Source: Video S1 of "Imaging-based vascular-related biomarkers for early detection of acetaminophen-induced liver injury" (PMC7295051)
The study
The authors examine what an APAP overdose does to liver endothelial cells and the liver microcirculation, using mice, cultured human endothelial cells and imaging of living animals.

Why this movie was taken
It is the untreated control (no APAP) in a culture assay of endothelial cell behaviour; other movies show cells given APAP. Two human cell types were mixed, 25,000 of each, and seeded on a layer of diluted, polymerised Matrigel in a chamber slide. Green: endothelial colony forming cells (ECFC) expressing GFP. Red: SK-HEP-1 cells, used in the paper as human hepatic endothelial cells, labelled with CellTracker Red CMTPX dye. Yellow is where the two signals overlap. Single merged field, live widefield microscope (Olympus IX81), 37 °C, 5% CO2. One image every 30 min for up to 12 h; the 25 frames fit this. No clock or scale bar is printed in the frames shown.

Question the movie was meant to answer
Without APAP, how do the two cell types arrange themselves on Matrigel over time, and where is each relative to the other?

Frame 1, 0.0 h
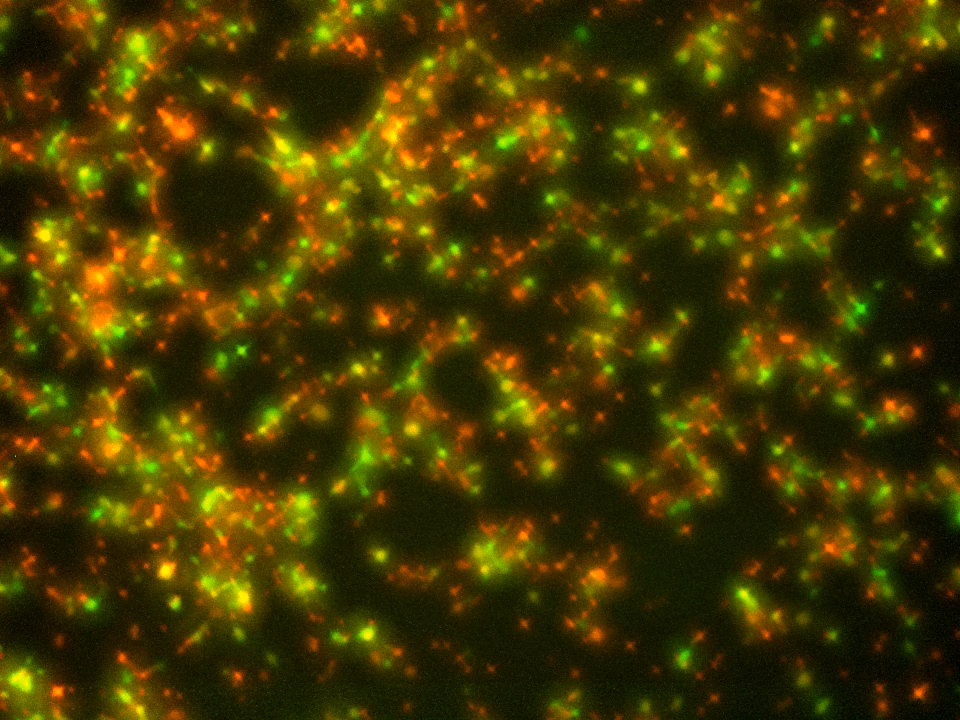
Two human populations, GFP-expressing ECFC and CellTracker-labelled SK-HEP-1, share a soft basement-membrane gel and have begun to gather into a rough, mixed network. On Matrigel, which is rich in laminin and collagen IV, cells are known to attach through integrins, contract with myosin and drag the gel along, so that the cell-gel layer opens into cell-free spaces bordered by cords, with little part for division. Endothelial, mesenchymal and epithelial cells all do this (PMC6834294), so cords alone do not prove vessel identity, and they need not contain a lumen. That matters for SK-HEP-1, used here as hepatic endothelium: one study found neither CD31 nor VE-cadherin in them and called them mesenchymal (PMC4206444), so how they would adhere to ECFC is open. This untreated culture sets the baseline for APAP: can the cells build cords, and do the two types share them or sort apart?

Many cells are still rounded, singly or in loose clumps, but this is not a random scatter. Chains of both types already border empty spaces, a thin SK-HEP-1 process curves along the edge of one large gap, and a few ECFC are elongated with short extensions. Attachment and early traction probably began before the first image, although uneven seeding could also leave gaps. ECFC and SK-HEP-1 lie intermingled within most clumps, with no clear sorting. Signal overlap in widefield may simply reflect stacked or out-of-focus neighbours, so it does not show fusion or dye transfer.

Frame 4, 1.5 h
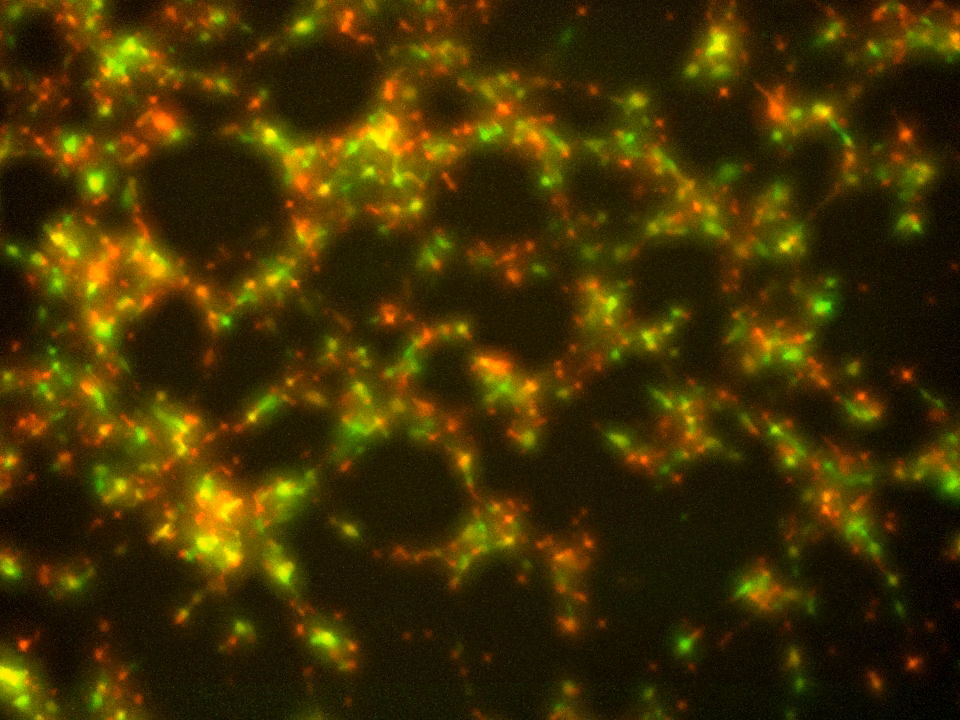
The cells are now pulling their loose clumps together into a connected network, too quickly for division to contribute much. Several neighbouring mixed clumps converge into one dense node, and the cells around it elongate and point toward it. The motion is collective: cells in the lower half of the field shift upward together while those along the top hardly move, and isolated cells in the lower spaces are carried the same way. A shared, graded drift fits contracting cells dragging the gel beneath them, as seen on Matrigel in other work (PMC6834294), better than each cell crawling alone, although neither matrix nor force is labelled here.

As cells gather into the borders, the spaces between them widen and take on smoother, rounder edges, so uneven seeding alone no longer explains the gaps. The main spaces are already outlined by 1 h, but links are still forming: separate groups of cells keep fusing, falling to about half their starting number by 1.5 h. A short chain of SK-HEP-1 cells now nearly links an elongated ECFC strand to the dense node, and a mixed strand reaches a formerly separate island. Both types still share nodes and strands without clear sorting, while some islands remain unconnected.

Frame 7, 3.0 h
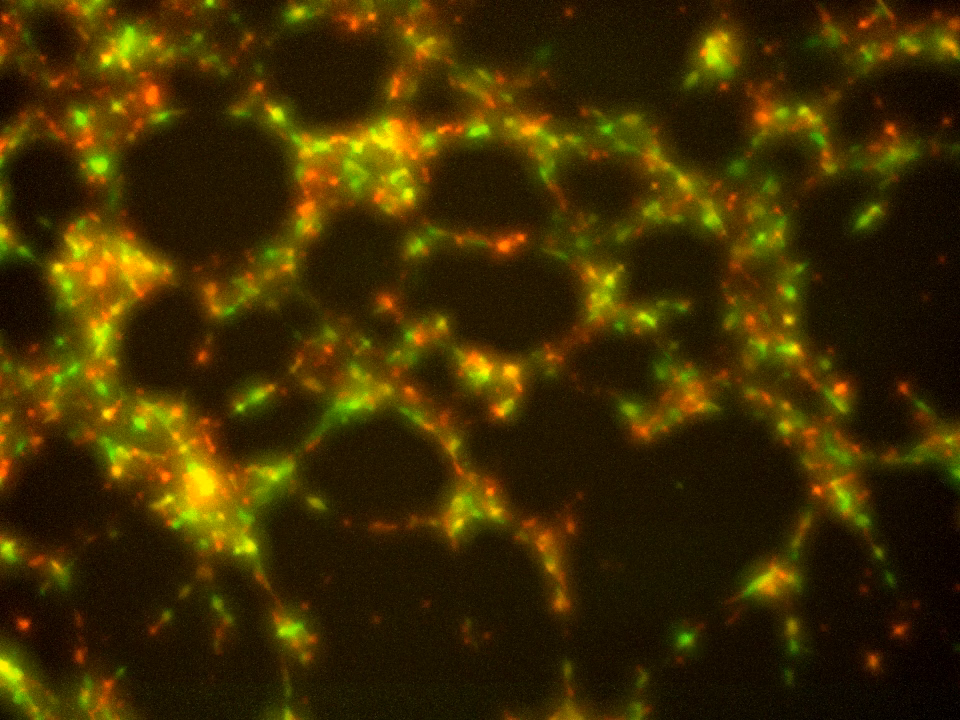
The network is now remodelling, with some links strengthening and others failing, as expected if contracting cells pull on anchored neighbours. Beside the dense node, ECFC on both sides of a gap stretch toward each other around a small SK-HEP-1 bridge, forming a nearly continuous mixed cord by 2.5 h that straightens by 3.0 h. The node becomes more compact while its link to the island below narrows to a fine SK-HEP-1-rich strand.

Other links weaken. A SK-HEP-1 chain that reached toward an elongated ECFC draws back to the node, and the thin bridge below the large round space loses most of its cells, leaving only a faint process and halo by 3.0 h, so two spaces are now barely separated. Traction probably exceeded adhesion there, though active retraction is also possible. Elsewhere, separate clumps merge into a longer column and a detached island gains a strand. Both cell types contribute to these links, still without sorting. Connection is now largely achieved, with about a dozen closed spaces, but contraction has not slowed: cell-covered area has dropped from about 54% to 43% since the start and is still shrinking at a steady pace.

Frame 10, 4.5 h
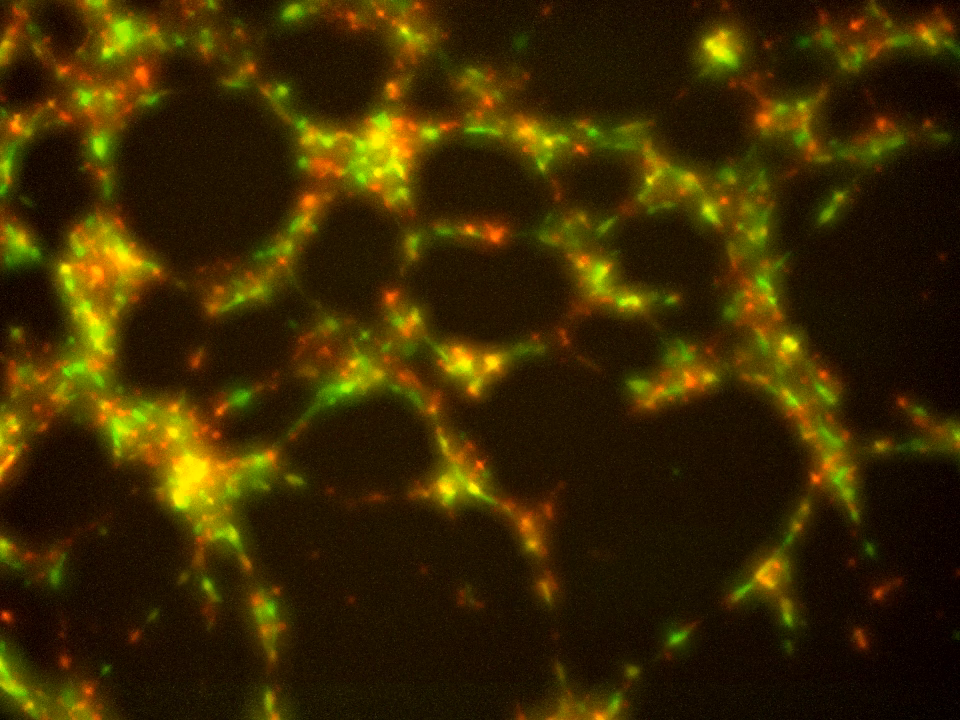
The network is now mainly compacting, with contracting cells turning broad, loose borders into denser nodes and narrower cords. In the most active area, a mixed clump draws in its trailing cells and becomes triangular by 4.5 h, as ECFC stretch from its corners toward the neighbouring clump and an SK-HEP-1 strand. Cells aligning under tension between anchored neighbours would produce this shape. A broad column and the main dense node also tighten.

Links still fail where few cells share the load: a beaded SK-HEP-1 thread to a nearby island breaks by 4.0 h, leaving a short stub, and one isolated clump loses its tail and rounds up. Elsewhere, a rounded ECFC elongates into the gap between two strand ends, though it does not clearly close it. Elongated ECFC make up several spans, but SK-HEP-1 share the same cords and nodes, so this is local variation rather than sorting.

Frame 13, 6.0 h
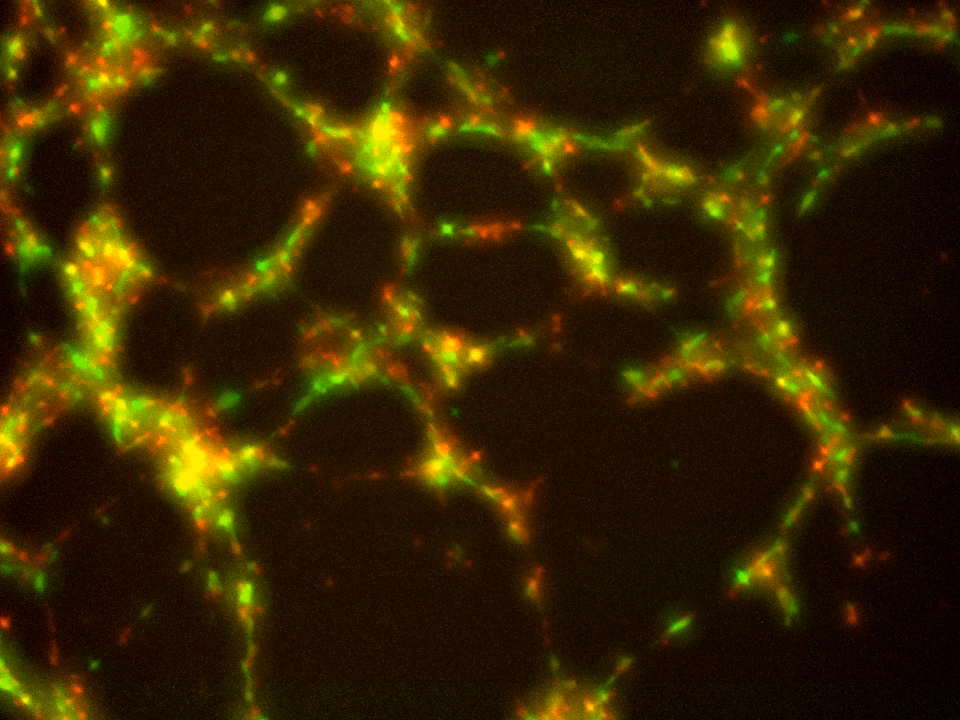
The network keeps compacting, and cells shift between links as the largest nodes draw in their edges. The upper dense node narrows as cells on its flank pull inward, leaving a slimmer strand on one side. The mixed cord curving away below it thins and straightens, and its junction with the node is almost cell-free by 6.0 h.

Some gaps close as others open. A lone elongated ECFC beside the lower-left node joins it by 5.5 h, forming a tip aimed at a fine SK-HEP-1 thread from the next node, though a gap remains. Below that node, scattered cells draw into a thin, nearly continuous mixed cord. On the far side, stretched ECFC link the main column to the clump above, and a lone ECFC aligns with a neighbouring arc. In the middle, the SK-HEP-1 strand that the triangular clump's ECFC were reaching toward gives way by 5.0 h: a few SK-HEP-1 cells are left isolated in the gap, and a slender process beside them fades by about 5.5 h, probably by retraction. With that link gone, the spaces on either side run together, the way cell-free areas on Matrigel usually grow (PMC6834294). Recruitment thus partly offsets link loss, still without sorting of the two types.

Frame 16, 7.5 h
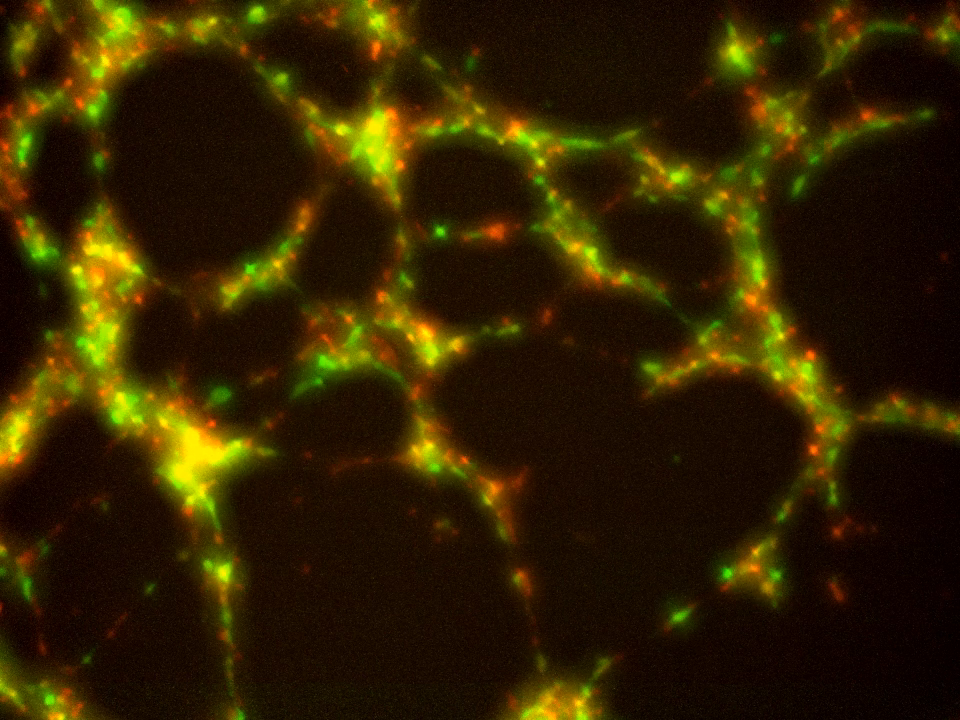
The cells keep closing short gaps while the sparsest links thin. The strand below the horizontal mixed cord becomes continuous with it by 6.5 h through elongated cells. At its other end, a fine ECFC process already stands out from a branch of the main column, and by 7.5 h an ECFC at the strand's tip stretches out to meet it, leaving almost no gap. The link is therefore being made from both sides. The central node settles against the cord beside it, and loose cells under the lower-left node narrow into a single strand led by a stretched ECFC.

In the middle, the SK-HEP-1 bridge contracts into a short clump, separating from its neighbouring ECFC. The gap between the lower-left ECFC tip and the SK-HEP-1 thread stays open.

Isolated specks in the lower cell-free spaces are carried toward the network, most of them by about three rounded-cell widths over this interval, while one specks' width or less separates the start and end of others near the middle and far edge of the field. Stage drift would move all of them equally, so the cells are probably dragging the gel itself, which supports the traction model; gel and cells are known to move together on Matrigel (PMC6834294). Both types still share nodes and cords, without sorting.

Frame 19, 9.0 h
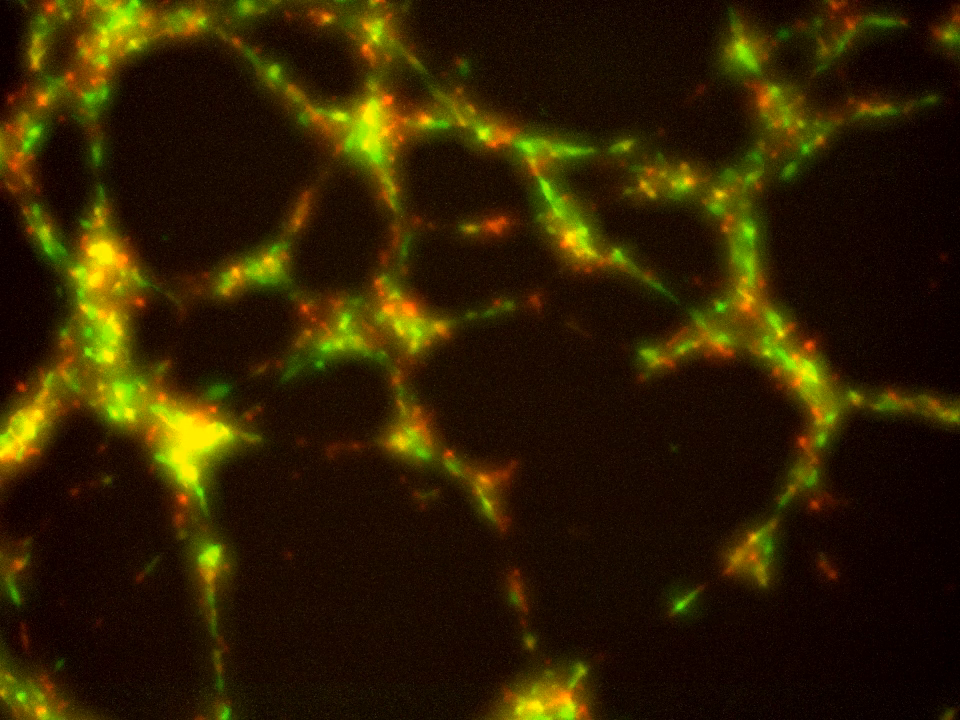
The cells are consolidating the network, turning close contacts into straight cords while sparse links fail. The fine ECFC process between the strand and the main column's branch connects by about 8 h, then straightens, as expected if both ends are anchored and contracting, though it stays thin. Higher up, the separate arc fuses into the column's upper clump and its free arm straightens. At the column's lower end, two prongs merge into one strand leading to the clump that hangs from it, which also compacts.

The SK-HEP-1-rich thread to the bottom node loses its already faint upper attachment by 8.5 h, leaving a short mixed fragment. The ECFC tip of the horizontal cord also separates from the neighbouring clump, which rounds up. Traction probably exceeded adhesion at both sites. A rounded ECFC beside the central SK-HEP-1 clump is lost by 8.0 h, leaving only a small faint remnant; detachment, death or loss of focus could explain it.

As links fail, neighbouring spaces merge, so the network now encloses only a few large meshes. Both types still share cords and nodes. ECFC make up the newly stretched span, but across the field they are no more frequent in thin spans than in thick parts, so there is no general sorting.

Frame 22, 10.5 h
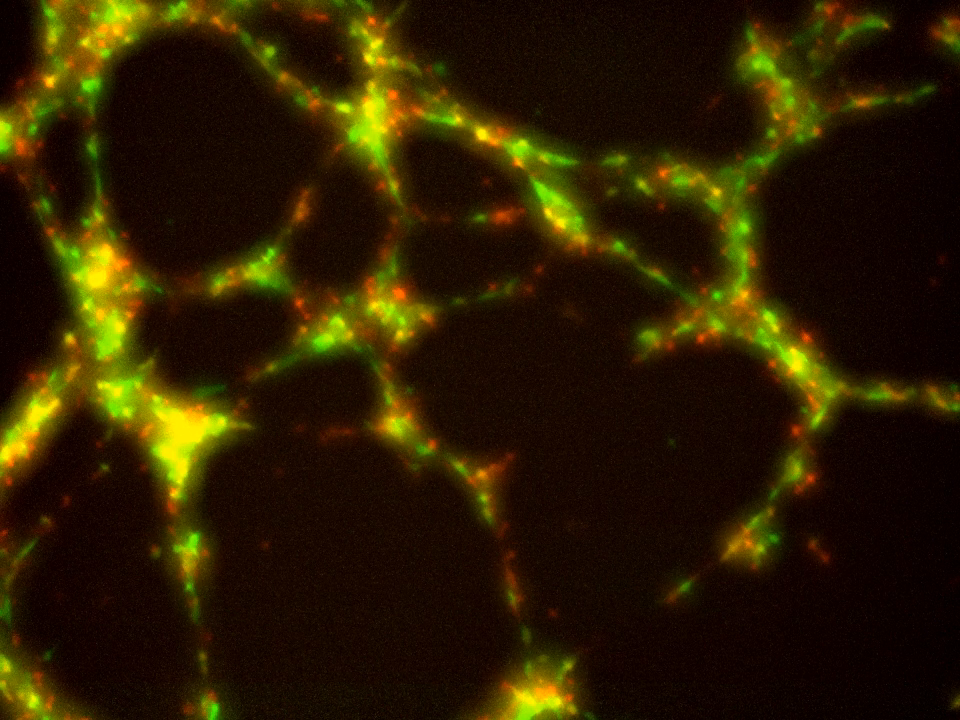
The cells now mostly refine the network: cords straighten, clumps stretch between anchors and some near-breaks are repaired, as continued contraction between fixed points would produce. The central mixed clump tightens into a spindle, and the span from it to the main column holds while it lengthens, with elongated cells now strung along it. The new junction therefore probably carries tension, though nothing here measures it.

New and returning links advance slowly. Loose cells beside the central node draw out into a mixed strand aimed at the lower-left node, and the SK-HEP-1-tipped branch next to it bends toward the spindle, leaving only a small gap. The thread to the bottom node is nearly continuous again, so its earlier failure looks partly reversible. The rounded clump beside the horizontal cord re-elongates into an arch, though a short gap remains.

Meanwhile the far-left border narrows, and the strand below the lower-left node thins to sparse beads, probably as cells are drawn into nodes. ECFC and SK-HEP-1 remain intermingled throughout.

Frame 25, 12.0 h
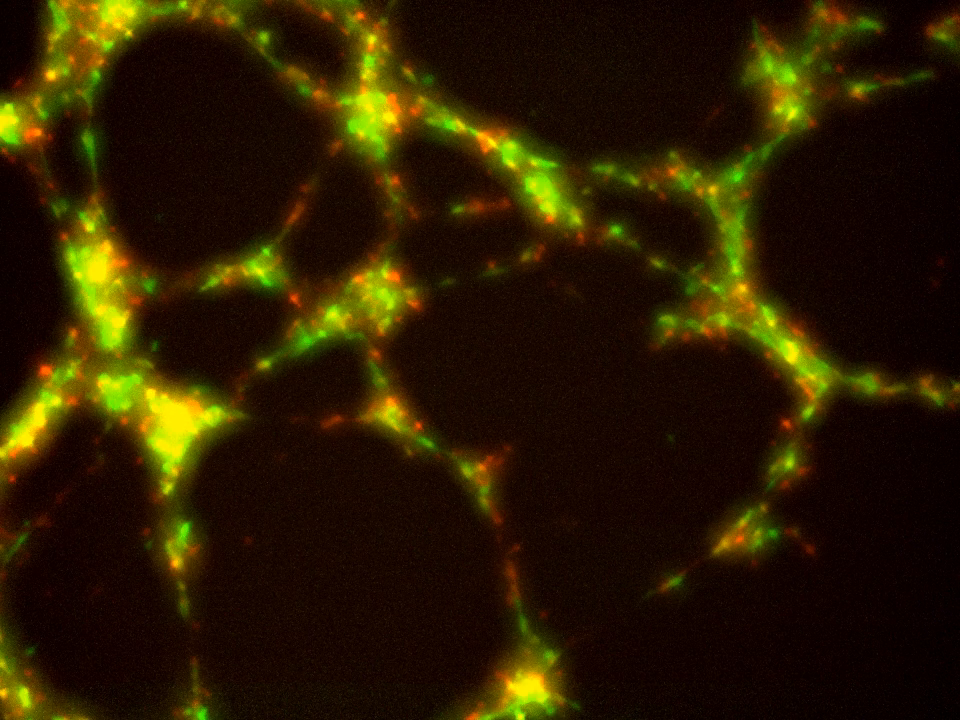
The cells end the 12 h still contracting: the nodes grow denser while the cords between them lose cells. The two lobes of the central node merge into one clump, the spindle shortens and merges with the horizontal cord, and the upper dense node rounds up as its ECFC tail draws in. The span from the spindle to the main column thins to spaced beads, so that junction now looks fragile. The SK-HEP-1-tipped branch of the central node is drawn toward the spindle while its base stretches into separate ECFC beads, so closing one gap opens another. The strands to the clump hanging from the column and below the lower-left node become patchier, probably from traction on sparse links.

Repair continues too. The mixed strand from the central node reaches the lower-left node by about 11 h through SK-HEP-1 cells, closing a new mesh. A stretched ECFC at the bottom node closes the lower end of its thread, although faint SK-HEP-1 beads still hold the upper end. An SK-HEP-1 process lengthens toward the upper node, leaving a short gap.

Without APAP, then, both types build one shared, still-changing network. They stay intermingled in nodes and cords; single spans or threads may be mostly ECFC or mostly SK-HEP-1, but neither type claims a separate territory.

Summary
ECFC and SK-HEP-1 build one shared network by gathering, adhering and contracting on Matrigel; traction on the gel is the likely engine, although force was not measured. At 0 h, many cells are rounded and lie in loose mixed clumps. Over the first hours the lower half of the culture shifts upward as a sheet, the main cell-free spaces are outlined, and separate groups fuse until about a dozen closed spaces exist by 2.5 to 3 h. Cell-covered area falls from about 54% at 0 h to 43% at 3 h, 36% at 6 h, 32% at 9 h and 28% at 12 h, slowing only after about 4.5 h. From 3 to 6 h, cords narrow and nodes compact, while sparse SK-HEP-1 links break and ECFC stretch across other gaps. From 6 to 9 h, close contacts become cords, including a junction with the main column at about 8 h, but failing links let spaces merge into a few large meshes. From 9 to 12 h, nodes densify and several cords thin to beads, yet the central node joins the lower-left node at about 11 h and the thread to the bottom node partly reforms. The untreated network is a changing balance of recruitment, contraction, failure and repair, still coarsening at 12 h.

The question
Without APAP, the two types organise together into nodes and cords around cell-free spaces, and they stay intermingled. A cell's neighbours are of its own type about half the time at 0 h (50%) and at 12 h (48%), essentially what random mixing gives, and ECFC are about as frequent in thin spans as in thick parts. Neither type forms a clear core, sheath or territory. The movie answers the arrangement over time clearly, but relative position only partly: widefield overlap cannot separate contact from stacking, and nothing shows lumens or depth. Cords also do not prove endothelial identity, since other contractile cell types pattern Matrigel too (PMC6834294). One field without APAP says nothing about the drug's effect.

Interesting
1. Isolated specks in cell-free spaces are carried toward the network from the first hours, one cluster by about twenty rounded-cell widths, while a speck near the far edge barely moves after 3 h. The cells are probably dragging the gel; fairly confident, since drift would move all specks equally and gel and cells move together in other Matrigel cultures (PMC6834294). Track embedded beads, with and without blebbistatin.

2. Sparse links break while nodes grow, yet some are repaired: the thread to the bottom node opens by 8.5 h and is nearly continuous at 11 to 12 h, though its upper end stays faint. Stability may depend on how many cells share the load. I am moderately confident of the loss and repair, less so of the cause. Vary seeding density, cut single cords with a laser and measure recoil and reconnection.

3. The types do not sort here, although one study found neither CD31 nor VE-cadherin in SK-HEP-1 (PMC4206444). In the paper's HUVEC control (Video S4), by contrast, many HUVEC stay scattered singly and ECFC predominate in the thick clumps. Contractile compatibility may matter more than shared endothelial junctions; low confidence, with one field each and different labels. Swap labels, image junctional cadherins by confocal, and compare single-type cultures.

